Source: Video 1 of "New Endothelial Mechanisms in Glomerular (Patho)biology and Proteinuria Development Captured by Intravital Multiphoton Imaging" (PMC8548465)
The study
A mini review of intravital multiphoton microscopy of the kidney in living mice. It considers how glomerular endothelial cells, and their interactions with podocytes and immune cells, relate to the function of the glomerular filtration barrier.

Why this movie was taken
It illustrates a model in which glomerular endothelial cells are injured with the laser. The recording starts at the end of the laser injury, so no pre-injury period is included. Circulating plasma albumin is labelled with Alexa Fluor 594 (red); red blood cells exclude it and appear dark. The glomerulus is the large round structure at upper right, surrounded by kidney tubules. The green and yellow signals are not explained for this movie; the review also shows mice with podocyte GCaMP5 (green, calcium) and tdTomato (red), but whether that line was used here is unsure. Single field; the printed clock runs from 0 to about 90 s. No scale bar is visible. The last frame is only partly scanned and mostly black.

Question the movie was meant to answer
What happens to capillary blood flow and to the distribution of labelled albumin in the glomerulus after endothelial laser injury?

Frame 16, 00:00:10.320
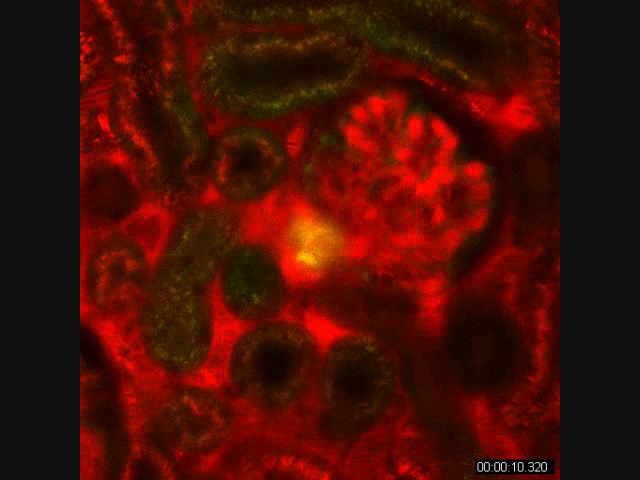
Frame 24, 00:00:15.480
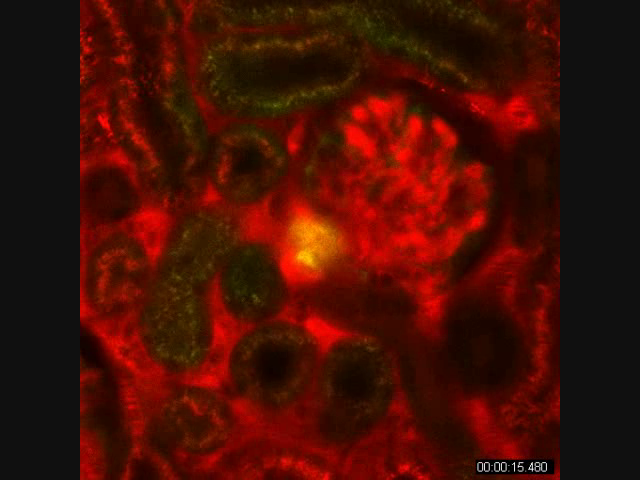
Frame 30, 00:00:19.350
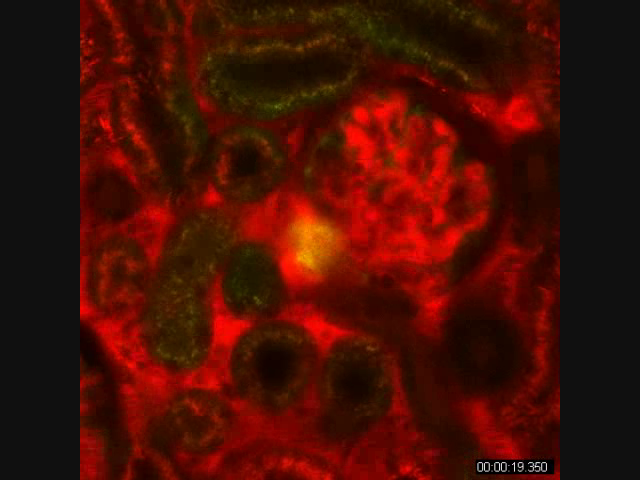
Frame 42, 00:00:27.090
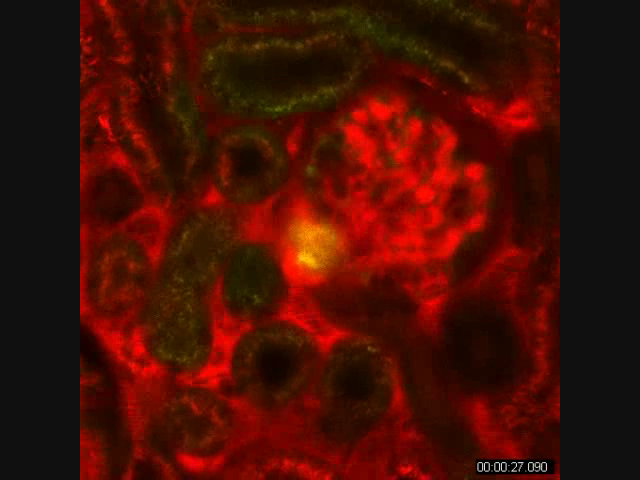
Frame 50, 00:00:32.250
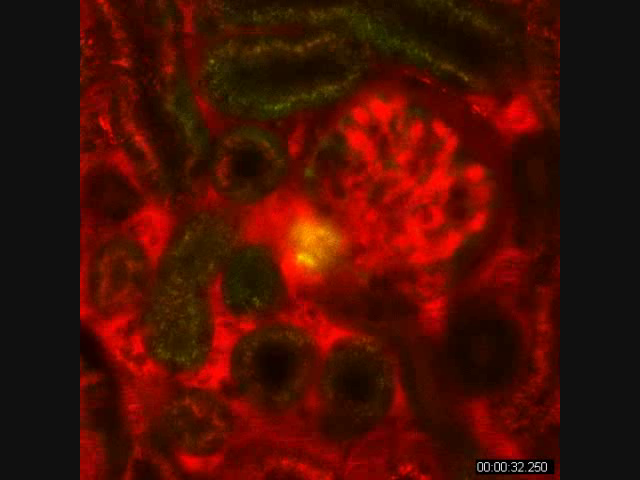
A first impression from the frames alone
Albumin rises far more slowly than normal filtrate turnover would predict. Seen: the crescent starts to brighten at about 10 s, rises almost steadily to about 60 s, then slows, ending above three quarters of the brightest-loop signal, with nearby tubule lumens dark. Established: in a normally filtering mouse nephron, filtrate should replace the small Bowman's space volume within seconds, so a constant leak should reach its plateau quickly. Inference: a ramp of over a minute suggests either that outflow to the tubule has nearly stopped, so leaked plasma accumulates, or that permeability keeps worsening long after the laser stops. These are different injury mechanisms, and the notes treat the steady rise only as a persisting leak.

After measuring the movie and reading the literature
Leaked albumin fills the kidney filter capsule slowly
After a laser injury to one kidney filter, blood albumin filled the surrounding capsule over more than a minute, too slowly for a steady leak flushed at normal speed; either flushing slowed or the leak kept growing, and this one movie cannot say which.

The tests that would decide the cause, washout of a freely filtered tracer and a view of the urinary pole, cannot be run on this movie. What follows concerns 1 glomerulus in 1 movie, without a control.

A healthy glomerulus pushes fluid through its capsule so fast that the fluid is replaced within seconds. If the barrier leaked at a constant rate and flushing continued as normal, capsular albumin should soon reach a plateau. It does not. The crescent rises above noise at 8-13 s, climbs almost linearly, and slows late without a clear plateau by 90 s. It ends at about two thirds of the bright-loop level. The change is large, unsaturated and confined to the capsule. All 12 sectors reach half-rise within about 5 s of each other, which argues against slow spread from one point.

From the Figure 2A scale bar I estimate a capsular volume near half a nanolitre. At 7.45 nl/min it turns over in about 4 s. Constant leak with washout near that speed fits worst in 12 of 12 sectors and at all 4 display gammas. That simple picture is rejected, if the volume and published filtration rate apply. My first fits exaggerated the margin; these values are corrected.

The reader's two alternatives are real and the movie does not separate them. At gamma 1, slow washout with a ramping leak fits best (RMS 0.0067), and beats normal washout with a growing leak (0.0094) in 9 of 12 sectors. But slow washout with a constant leak (0.0101) does not beat the growing leak, which wins in 9 of 12 sectors.

I lean towards slowed washout, at about 45%. Flicker falls to a median 0.52 in 60 tuft tiles against 0.88 in 53 peritubular tiles, and the source describes diminished plasma flow. Less filtration is an inference from that. Against it, 2 of 8 tubular boxes, both just under the glomerulus, brighten modestly late on and could be receiving outflow. Another laser-injury study reports that perfusion was not lost.

The source shows this glomerulus before and after, and names both rising permeability and locally reduced filtration, but plots no time course. The filling curve and the washout argument are a modest extension of it. Both source figures were opened; its primary laser-injury reference was not. If flushing did slow, capsule brightness here reflects accumulated leak and not sieving alone.

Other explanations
1. Near-normal outflow, permeability worsening for about 70 s (about 35%). For: RMS 0.0094 at gamma 1 (ramp 73 s); beats constant leak with slow washout in 9 of 12 sectors; 2 of 8 tubular boxes brighten late; the source speaks of 'rapidly increasing' permeability. Against: needs an apparent sieving near 0.66 with full flow into the tubule, yet no sampled lumen becomes bright; weak, because this nephron's tubule was not identified.
2. Constant leak into an almost closed space, no worsening (about 15%). For: RMS 0.0101 at gamma 1. Against: misses the lag and acceleration; a ramp with washout 0.01/s has lower BIC in 9 of 12 sectors. Not excluded, as gamma changes the curvature.
3. Point leak spreading by diffusion (<5%). Against: 12 of 12 sectors reach half-rise within about 5 s.
4. Display, drift, focus, saturation or bleaching artefact (<3%). Against: large, unsaturated, confined to the capsule.
5. Constant leak with normal washout: rejected in 12 of 12 sectors and at 4 of 4 gammas. Even at 1.7 (unit read as nl/min), turnover is about 16 s; washout 0.07/s still fits poorly (RMS 0.047-0.071). This rests on my volume estimate.

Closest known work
Nearest: PMC8548465 (source, opened): same glomerulus, leak within 1 min, reduced plasma flow and locally reduced filtration. New here is only the measured filling curve and the argument that constant leak plus normal washout cannot give it.
PMC9550881 (passages opened): two-photon intraglomerular laser injury in mice; plasma-marker leakage starts locally at once and is overexposed by 15 min. Same: progressive build-up. Differs: no seconds-scale curve or washout model in those passages. It reports perfusion not lost, which does not favour stalled filtration, although its injury may differ.
PMC8262275 (passages opened): laser endothelial ablation and albumin sieving over days; no acute filling curve found in those passages.
PMC8765042 (passages opened): Alport mice with microthrombi and albumin leakage; chronic.
PMC9192459 and PMC8210690, passages opened: normal single-nephron filtration, used for expected turnover.
The source's reference 12 on single-cell laser injury was not opened, so it may hold similar curves.

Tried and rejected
My earlier RMS values for constant leak with fixed washout (e.g. 0.18 at 0.3/s) were too large because the onset time stuck in the optimiser; an exhaustive grid gives 0.109 at gamma 1. The rejection stands with a smaller margin. My earlier statement that sampled lumens stayed flat was too strong: 2 of 8 boxes rise. An earlier peritubular flicker control used only a few boxes, which disagreed; replaced by 53 tiles. A patch under the tuft near (360,285) rises 82->153 but could be capsule or interstitium; not used. No leak front was found by sector. Capsule distension could not be measured: the edge finder was unreliable while the space was dark. Model choice by fit alone was rejected: gamma changes the ranking.

